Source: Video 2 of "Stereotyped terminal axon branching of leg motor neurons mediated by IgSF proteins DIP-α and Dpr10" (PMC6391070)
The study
The authors ask how motor neurons of the adult fly leg come to have their characteristic axon endings on particular muscles. They image leg motor axons during pupal development and test the role of cell-surface proteins.

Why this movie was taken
It is part of the basic description of normal development. A wild-type pupa is filmed live through a window in the pupal case over one foreleg (T1). Motor neurons of one lineage, LinA/15 (29 leg motor neurons), express membrane-bound GFP (myr::GFP), shown in a purple-to-yellow colour scale, brighter meaning more signal. Muscles are not labelled. There is a single panel. In the first frame a dotted box marks the proximal tibia ("Proximal Ti"), and "Ti-ltm" marks the axon bundle going to the tibia long tendon muscle. One z-stack was taken every 10 min; the clock is h:min, 00:00 to 12:30. The caption gives about 40 to 50 h after puparium formation, although the clock spans slightly more than 10 h. Scale bar (vertical line, lower right) 50 µm.

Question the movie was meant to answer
What do the motor axons to the tibia long tendon muscle, and their endings, do during this period?

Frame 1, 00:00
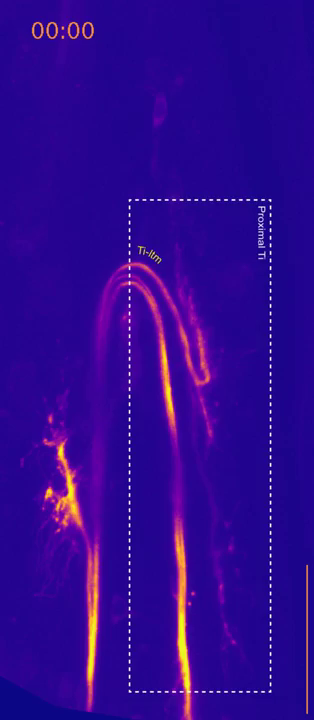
Each leg motor neuron has its cell body in the ventral nerve cord, outside this view, and sends one axon into the leg, where it must leave the shared nerve at the right place and branch on a particular muscle. Such endings become glutamatergic synapses in the adult. The tibia long tendon muscle pulls on the long tendon that runs to the claw. Membrane-bound GFP outlines axons and fine branches of the 29-neuron LinA/15 lineage, but muscle and synapses are unlabelled, so contact with muscle can only be inferred.

By now, outgrowth and route choice are largely finished. The axons run together along what is probably the femur, arc over at the folded femur–tibia joint and enter the tibia, where the main bundle continues distally. The Ti-ltm axons have already separated from it as a discrete bundle whose ending faces two ways from a tight hairpin turn: one limb doubles back, with faint threads reaching roughly 45 µm toward the joint, and a dimmer process runs about 20 µm distally. A still fainter branch with small swellings extends further down the tibia. It is probably another Ti-ltm branch, because in a companion movie of an earlier stage the Ti-ltm bundle splits into joint-facing and distal branches. On the femoral side, another group already has a bright, bushy arbor, so endings differ in extent between targets.

The movie will test whether the Ti-ltm endings then extend, branch, prune or hold, and whether the bundle stays intact.

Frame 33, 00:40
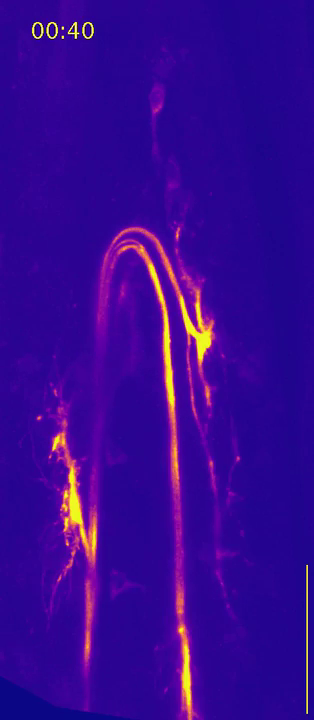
The Ti-ltm axons are beginning to elaborate their ending at the hairpin, while the shared bundle that delivers them holds its course. At 00:00 the turn was a narrow, smooth loop; after 00:20 it thickens, and by 00:40 it is a broad, bright node bearing short spiky processes. On the joint-facing side a thread brightens about 40 µm from the turn, and on the other side the distal process comes to meet the thin distal branch from 00:20, in projection at least. Myr::GFP marks membrane, so the gain probably reflects more membrane packed into fine, filopodia-like sprouts exploring the developing muscle, although the changing depth of the axons within the stack may add to the brightness.

The hairpin and the nerve's arc shift together by roughly 12 µm while the femoral branch point barely moves, so tissue movement or lengthening around the joint probably carries the axons; this is not retraction. The femoral arbor remains bushy but rearranges its fine twigs, suggesting that it too is still exploring. Patchy brightening and dimming along the main nerve is best read as a depth effect.

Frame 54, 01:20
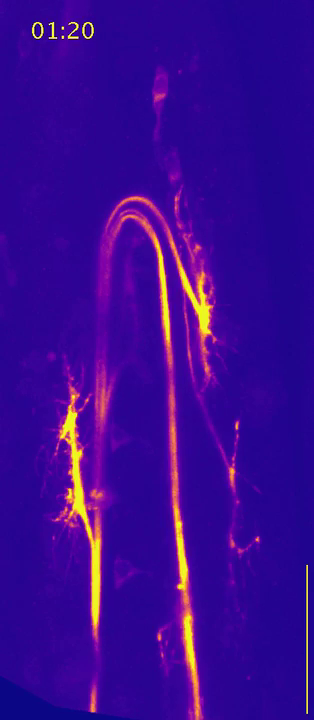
The Ti-ltm axons are exploring sideways and toward the joint from an established ending. The compact node at the hairpin thins by 00:50, so part of the gain I read at 00:40 was transient or a depth effect. At 00:50 one joint-facing thread lights up to about 48 µm from the turn, and by 01:20 bright membrane is spread along the ending, which bristles with short, filopodia-like processes on both sides. Such turnover would let the axons sample the developing muscle before stabilizing branches, though contact remains unseen. The bristly distal process is still some 20–25 µm long and again meets the thin distal branch at 01:10. The parent bundle stays intact.

The thin distal branch reorganizes too: its far end now carries a process pointing back toward the joint and a side twig. The nerve's arc has shifted another 11 µm or so, roughly twice as far as the femoral branch point, again suggesting tissue movement.

A rounded, labelled body appears beside the femoral nerve at 01:10 and abuts it by 01:20. It is possibly a wandering hemocyte, but its identity is unproven.

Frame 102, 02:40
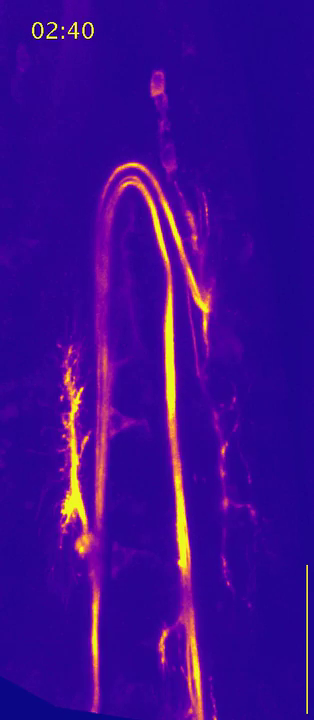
The Ti-ltm axons keep remodelling their ending at its established site while the axon stretch that delivers them lengthens. The ending bristles with bright spikes at 02:00–02:10, then looks sparse and thin by 02:40. The swings between neighbouring stacks are too large to call this pruning, and depth may contribute. The bundle stays intact, and the distal process touches the thin distal branch again at 01:30 and 01:50.

The nerve's arc advances another 11 µm, but the hairpin moves only about 3 µm, so the two no longer shift together as they did at 00:40. Labelled cells between the nerves, which are not part of the axons, also move about 5 µm toward the joint, which supports tissue movement. Axons on both sides of the arc are probably being stretched or growing along their length. The thin distal branch's side-twig node moves steadily about 13 µm toward the joint, yet a distal twig persists beyond it, arguing against simple retraction.

The femoral arbor becomes slimmer, with short lateral spikes. The rounded body leaves the femoral nerve by 01:30–01:40, and a similar one is beside the branch point again from 01:50, strengthening the case for motile cells such as hemocytes.

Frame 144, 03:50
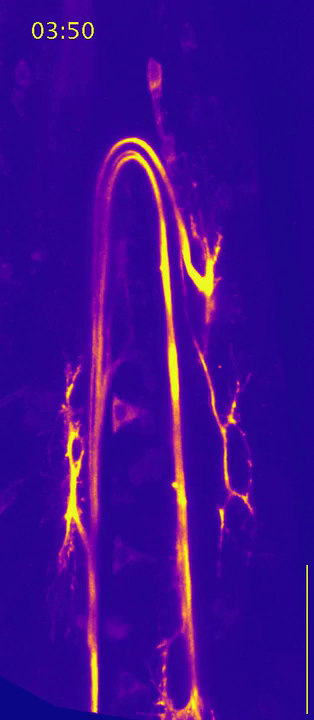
The Ti-ltm axons gather their ending into a thicker, branched tuft while the tissue around the joint keeps carrying them along. The hairpin brightens at 03:20, dims by 03:30, then at 03:50 becomes a broad U with several stout, pointed processes. This suggests some membrane is concentrating in fewer, thicker branches, but the flicker means consolidation is unproven. The arc advances steadily by about 8 µm; the hairpin lags, then catches up mostly after 03:30, so the delivery stretch gains no net length, weakening my 02:40 idea of continued lengthening.

The distal process and the thin distal branch now converge in a clear Y at 03:00–03:10 and 03:30, so the two Ti-ltm branches probably touch or share a path for a short stretch, although projection cannot prove it. The thin branch thickens, gains a side twig nearer the joint and nearly halts its drift. One femoral side branch persists throughout, ending as part of a loop, so some branches are probably being stabilized amid twig turnover.

A small bump on the tibial nerve, which until 02:40 only kept pace with the arc, now travels about 25 µm toward the joint, faster than the arc, perhaps a moving swelling or cell process. The rounded body is gone from the femoral branch point by 02:50.

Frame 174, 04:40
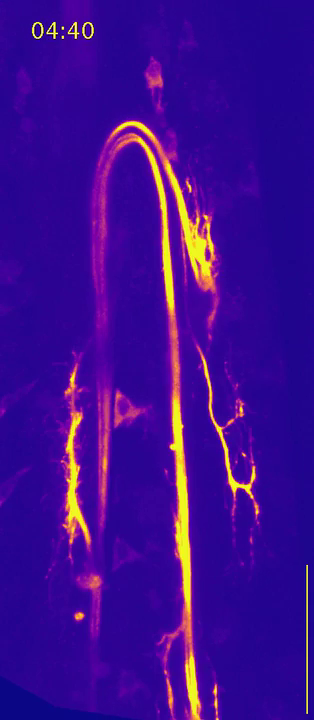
The Ti-ltm axons are splitting their ending into a brush of branches that mostly point back toward the joint. At 03:50 it was a smooth U with a few stout prongs. From 04:10 onward, several roughly parallel processes rise from it, and by 04:40 bright strands and gaps occupy the turn. The hairpin dims at 04:30, but the multi-branched pattern persists, so this looks like real branching rather than flicker. The axons may be spreading out, probably along developing muscle fibres, although the muscle is unseen. On the distal side, the process about 20 µm long keeps meeting the thin distal branch, most brightly at 04:00 and 04:30, so their junction is recurrent.

The arc advances steadily by about 6 µm while the turn barely follows, so the delivery stretch lengthens slightly again. The thin distal branch drifts only about 3–4 µm while its tip becomes a fork.

The femoral loop is lost from view by 04:00, weakening my 03:50 suggestion of stabilization there. The tibial bump travels another 13 µm or so toward the joint, outpacing the arc. Rounded bodies reappear and shift beside the femoral nerve, consistent with motile cells.

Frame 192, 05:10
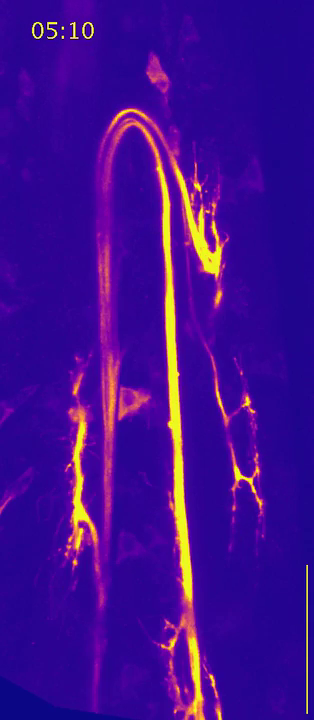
The Ti-ltm axons are resolving their ending into a few separate, long branches that run back toward the joint. The crowded brush of 04:40 opens from 04:50 onward into three or four slender, roughly parallel processes with clear gaps. By 05:10 these carry small side twigs, and the longest visible one reaches about 40 µm from the turn. The pattern persists while brightness varies, supporting real branching. Separation may spread the axons over different developing muscle fibres, but some faint threads were already present, so sharper focus could explain part of the apparent lengthening.

The arc advances about 4 µm and the turn about 5 µm, so the slight lengthening of the delivery stretch noted at 04:40 was not sustained. The thin distal branch drifts about 2–3 µm the same way, keeping its fork while its side twigs nearly meet in a ladder-like outline.

The bump on the tibial nerve creeps another 7 µm or so toward the joint, and a second swelling on the nerve's other edge covers about 17 µm in the same 30 minutes. Both outrun the arc, so tissue movement alone cannot carry them; they may be membrane swellings, the ends of withdrawing processes or parts of motile cells. Further distally, another tibial arbor shows more spread-out twigs. The femoral ending keeps reshuffling its twigs, and the rounded bodies near its base disappear from view by 05:10.

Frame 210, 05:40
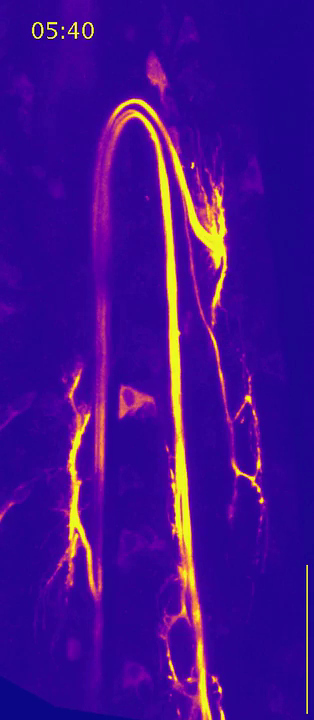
The Ti-ltm axons are still reorganizing their ending, and the distal side of it, which has been there since the start, now becomes much brighter. The few separate branches of 05:10 give way by 05:20 to a dense brush of fine processes pointing toward the joint, so my reading that they were resolving into a few long branches was premature. On the opposite side, the distal process looked like a bright stub about 12 µm long with a faint tip at 05:10; by 05:20 it is bright for nearly its whole length of some 17–21 µm, and it stays so. Its reach is no greater than before, so it is probably gaining membrane or more axons rather than growing out, although depth may help. Its faint tip again touches the thin distal branch at 05:20.

The arc advances about 3 µm and the turn slightly less, with the bundle intact. The ladder-like distal branch drifts a similar distance. The second swelling on the tibial nerve moves about 14 µm toward the joint.

Beaded side processes along the tibial nerve also reach about 15 µm further toward the joint, mostly by 05:20, then hold. Below them the nerve separates into parallel strands, either loosening fascicles or clearer focus.

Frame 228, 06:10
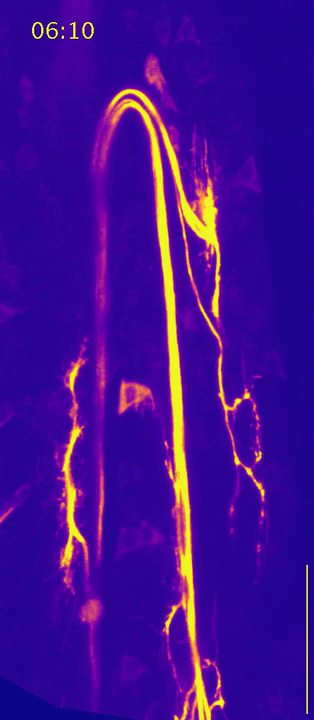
The Ti-ltm axons keep their two-way ending, and the distal-running process meets the thin distal branch once more. By 06:00 it has lengthened slightly, to about 23 µm, and closes a bright Y with that branch; at 06:10 it lies alongside, a few micrometres away, while the thin branch brightens along its length. Similar junctions have come and gone since 00:20, so the two branches probably run along a shared path, perhaps one developing muscle, and touch repeatedly, but overlap in projection could look the same.

On the joint-facing side, the brush looks sparse and blurred at 05:50, then recovers. Its longest threads still reach about 35 µm, so it shows turnover or depth change rather than pruning or net growth. The arc advances about 3 µm and the turn about 6 µm, so the delivery stretch shortens slightly.

The femoral arbor extends roughly 8–10 µm toward the joint, mostly by 06:00, while its fine twigs near the branch point fade. This suggests it is shifting where it explores. A rounded body appears abruptly beside the femoral nerve at 06:10, again consistent with a motile cell.

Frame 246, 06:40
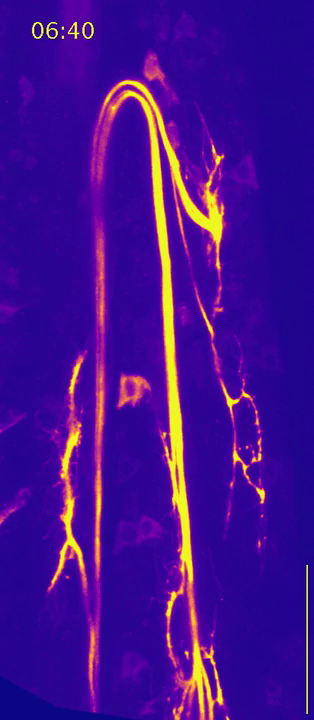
The Ti-ltm axons replace their parallel brush with one dominant branch toward the joint, while the bundle feeding it stays intact. The brush first shows shorter threads over a bulkier base at 06:20. By 06:30 membrane is concentrated in the branch farthest from the main nerve, and by 06:40 this is a kinked stalk with a bright node about 25 µm from the turn and a fine thread reaching about 43 µm. Probably one branch is being reinforced while its neighbours withdraw, but earlier brushes recovered, so selection is unproven.

The distal-running process dims by 06:40 without shortening; its tip lies beside the thin branch, linked to it only by faint signal. Arc and turn each advance about 3 µm.

The femoral arbor's joint-facing tip gives back about 8 µm by 06:30, so its advance at 06:00 was brief. Near its branch point, faint splayed twigs give way to a stouter branch about 17 µm long, reversing their earlier fading. The rounded body, if the same one, lies about 25 µm further along the nerve at 06:20, then disappears, consistent with a motile hemocyte.

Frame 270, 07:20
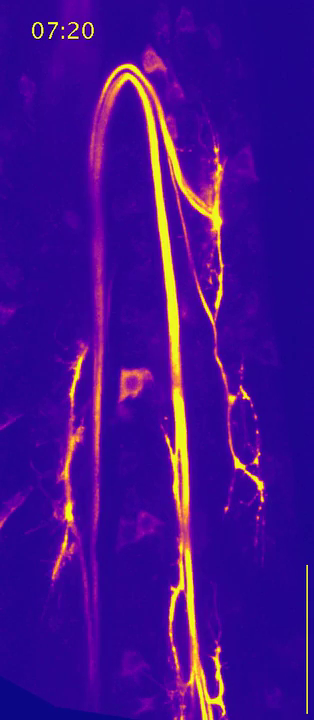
The Ti-ltm axons lengthen the distal side of their ending and hold its junction with the thin distal branch, while the joint-facing side keeps turning over. The faint gap present at 06:40 narrows at 06:50, closes into a Y by 07:00 and stays closed through 07:20, with the distal process about 7 µm longer, at roughly 33 µm. Three successive closed stacks strengthen the idea that these axons follow one developing muscle or each other, although projection cannot prove contact.

Toward the joint, the kinked stalk dissolves into a short brush by 07:00, weakening my suggestion that it was being reinforced. By 07:20 the brush is a slender, beaded stalk, almost in line with the distal process, so the ending lies increasingly along the tibia.

The arc advances about 5 µm and the turn about 4 µm, with the bundle intact. The thin branch's ladder-like outline persists nearly in place, though its outer strand dims at 07:20. A rounded body appears between the nerves at 06:50 and then fades, beside a nucleated cell that barely moves; this cell cannot be a leg motor neuron soma and is probably off-target labelling.

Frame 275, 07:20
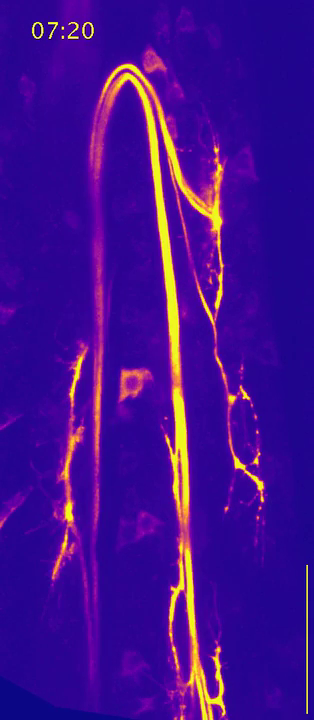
The Ti-ltm axons show no change here because no developmental time has passed: the clock stays at 07:20 and the same stack is being held. The unchanged ending is therefore not evidence that its branches have stabilized, and the persistence of the distal junction gets no further test.

The hold does refine my last description of the joint-facing side. Beyond the bright, beaded stalk, which reaches about 18 µm from the turn, the axons still send out very faint threads that form a narrow loop and extend to roughly 35–40 µm. The ending's reach toward the joint is thus similar to that of the earlier brushes, so the slender stalk probably reflects membrane redistributed among branches, or threads lying at another depth, rather than wholesale withdrawal. Whether these threads thicken or vanish must wait for the next stack.

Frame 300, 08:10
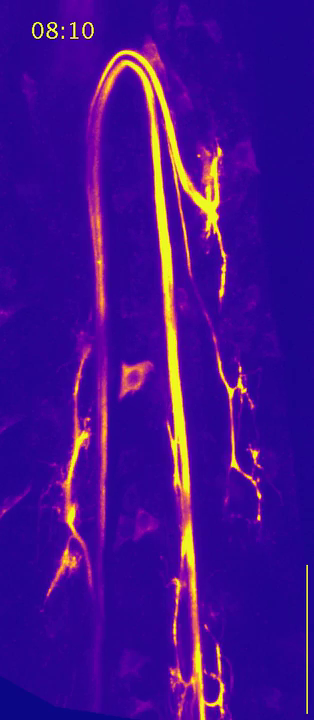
The Ti-ltm axons keep both sides of their ending but rearrange each, and the junction with the thin distal branch comes apart. The link thins at 07:30–07:40, and from 07:50 through 08:10 nothing detectable joins the two: the distal process lies about 5 µm to the side, still some 30 µm long. It has let go of the thin branch without retracting, so the two may be settling on separate paths, but earlier separations were followed by new contact. Short extra prongs beside it, seen on and off since about 06:00, persist.

Toward the joint, the slender stalk thickens from 07:30 and by 08:10 divides into stout parallel branches that reach about 25 µm. The threads beyond them become barely detectable after 07:50. Probably the axons are putting membrane into sturdier branches while much of their finer exploration fades from view, but earlier brushes recovered and depth may hide fine threads.

The arc advances about 5 µm and the turn about 2 µm, with the delivery bundle intact. The thin branch's ladder opens as its outer beaded thread breaks up or dims, so that outline was not stable.

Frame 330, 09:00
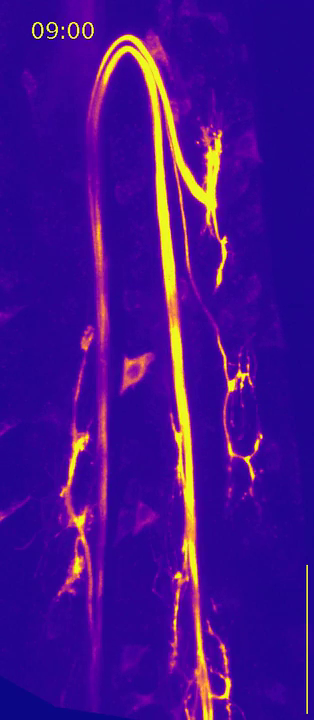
The Ti-ltm axons maintain a short, thick ending toward the joint, with rapid turnover now seen mainly at its tips. The stout branches look slim at 08:20 and forked at 08:40, but by 09:00 they form a dense column topped by a fine tuft. Their bright part stays near 25 µm long, modestly supporting my 08:10 idea of sturdier branches, while very faint threads still reach about 35 µm and are clearest at 08:50–09:00, so far exploration has dimmed rather than stopped. The distal process keeps its roughly 29 µm length, moves with the turn and stays clear of the thin distal branch. The bundle stays intact while arc and turn advance about 5 and 4 µm.

The thin distal branch regains its outer beaded strand at 08:20, but it is patchy again by 08:50 and broken at 09:00. The ladder's breakup at 08:10 was therefore probably turnover or a depth effect, not dismantling.

The femoral arbor keeps its main branches but reshapes its twigs, and its joint-facing tip swells at 09:00, possibly as a growth-cone-like end.

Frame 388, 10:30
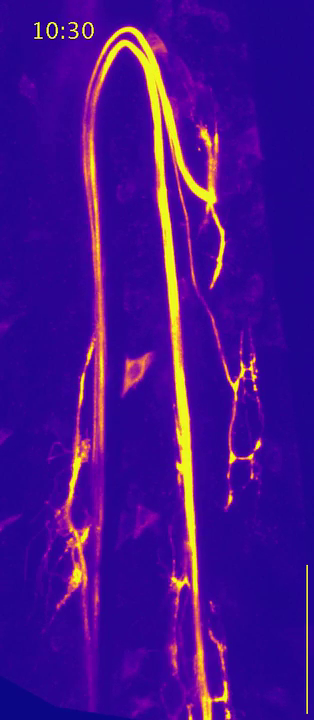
The Ti-ltm axons reopen their joint-facing ending into two main branches and still send fine threads beyond them. The dense column of 09:00 splits by 09:10, and a two-pronged plan, usually an open V, recurs to 10:20 before the prongs look closely parallel at 10:30. One prong is slender and the other ends in a frayed, changing tuft. The faint threads beyond are clearest at 09:30. The ending's dimming by 10:30 may reflect depth.

The distal process keeps its roughly 30 µm length, becomes smoother and never rejoins the thin distal branch, while short prongs beside it come and go. This side is probably the more stable, though synapse formation cannot be judged.

The arc advances only about 2–3 µm and the turn 1–2 µm in 90 minutes, so joint movement has slowed markedly. The thin distal branch keeps its inner strand and rungs, but its outer strand is largely missing at 09:10, closes by 10:10 and is dim again by 10:30; it also extends spikes toward the joint.

The swollen femoral tip stays in place until 10:00, then slims against the nerve, weakening my growth-cone idea; fine twigs still spray from that arbor.

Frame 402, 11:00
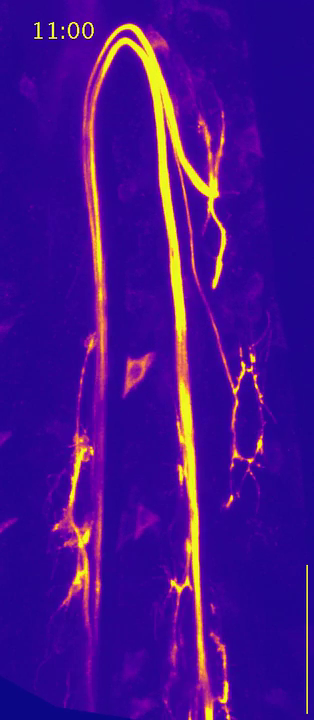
The Ti-ltm axons keep their two-pronged ending toward the joint, while turnover continues mainly in the finest processes. At 10:40 the prongs again form a clear V, as they did between 09:20 and 10:20, so their close spacing at 10:30 was a passing state rather than a step toward fusion. The slender prong reaches about 26–28 µm from 10:50, similar to its reach at 10:20, so it is fluctuating more than growing. The other stays frayed and dims after 10:40, so it may be thinning or lying at another depth. The distal process keeps its roughly 30 µm length, and a faint prong beside it still comes and goes, supporting a more stable distal side. Arc and turn advance only 1–2 µm.

A side branch of the tibial nerve shows how brief exploration can be: it bears a curled thread at 10:40, a straight one about 13 µm long at 10:50, and only short stubs by 11:00. This is probably a filopodium probing and withdrawing. The thin distal branch's ladder has a gap at 10:40 but closes fully by 10:50–11:00 and sprouts hair-like side threads, while the femoral arbor's joint-facing stretch thins, leaving a small bulb near the nerve.

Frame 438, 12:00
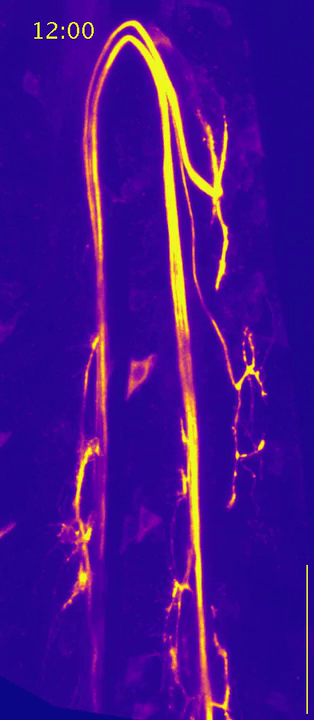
The Ti-ltm axons now hold the main framework of their ending, with the joint-facing prongs still in a V and turnover confined mostly to fine side processes. The slender prong keeps a reach of about 25–28 µm. The frayed one alternates between bright and dim in successive stacks but recovers by 11:50, weakening my 11:00 suggestion that it was thinning. The distal process stays roughly 30 µm long, while the short prong beside it shrinks almost to nothing by 11:40, then shows only as a stub. The bundle is intact, and arc and turn move only about 1 µm, so these changes owe little to tissue movement.

The thin distal branch instead loses its closed ladder: the outer strand fades from 11:40, leaving separate stubs, while the inner strand and a thickened junction remain. It may be pruning, but this strand recovered after 08:10.

Further down the tibial nerve, another arbor's beaded strand brightens from 11:20 and persists, probably a reinforced branch. The femoral arbor carries fewer fine twigs by 12:00.

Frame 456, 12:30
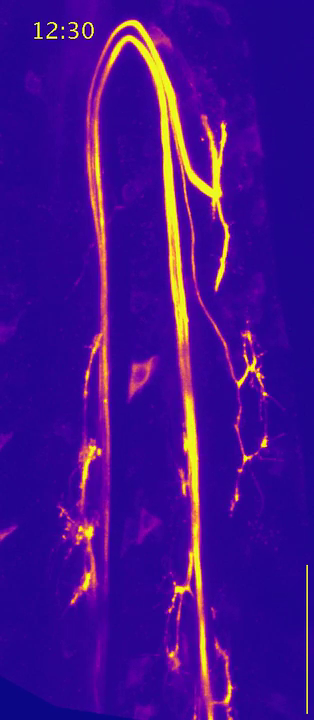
The Ti-ltm axons end the movie holding the framework they settled into: an intact bundle, two joint-facing prongs and a smooth distal process still about 30 µm long. The frayed prong dims at 12:10 and recovers by 12:30, again more like depth or local turnover than pruning. Arc and turn move less than 1 µm.

The thin distal branch's outer strand is most broken at 12:10, then returns by 12:30 as a dim, beaded thread that nearly closes the ladder again and bears hair-like threads, so my 12:00 pruning idea weakens. Further down the tibia, an arbor's looping strand loses its distal stretch by 12:20 and ends in a bulb, possibly local withdrawal. The femoral arbor sprouts fresh spikes from a persistent node.

Over the whole movie, the Ti-ltm axons kept their route and an ending that faced two ways from the start. They strengthened its distal side, parted it from the thin distal branch after 07:40, and simplified the joint-facing brush to two prongs through repeated sprouting and loss. They were probably matching branches to developing muscle, but synapse formation remains untested here.

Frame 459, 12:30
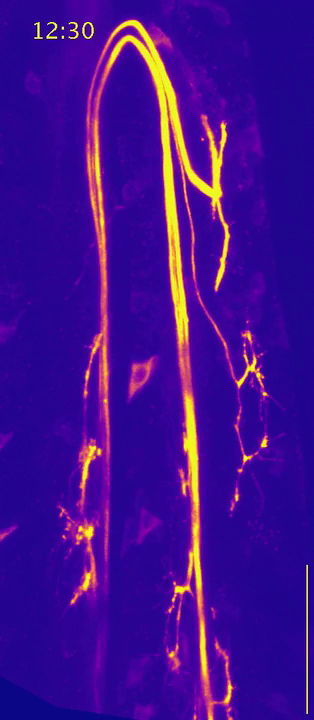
The Ti-ltm axons show no further change because the clock stays at 12:30 and the same final stack is being held. The still ending is therefore not evidence that its branches have stabilized, and turnover was still under way at the last real time point: the thin distal branch had just rebuilt its outer strand, and the femoral arbor had just put out new spikes.

The hold does allow a closer look at the femoral nerve. Near the joint, its axons run as several parallel strands that converge further from the joint, so the lineage probably travels as distinct fascicles within a shared nerve. A very faint, beaded thread about 20 µm long appears to leave this nerve between the joint and the femoral arbor. It may be a fine exploratory motor process, but off-target labelling or a neurite merely crossing the nerve in projection cannot be excluded.

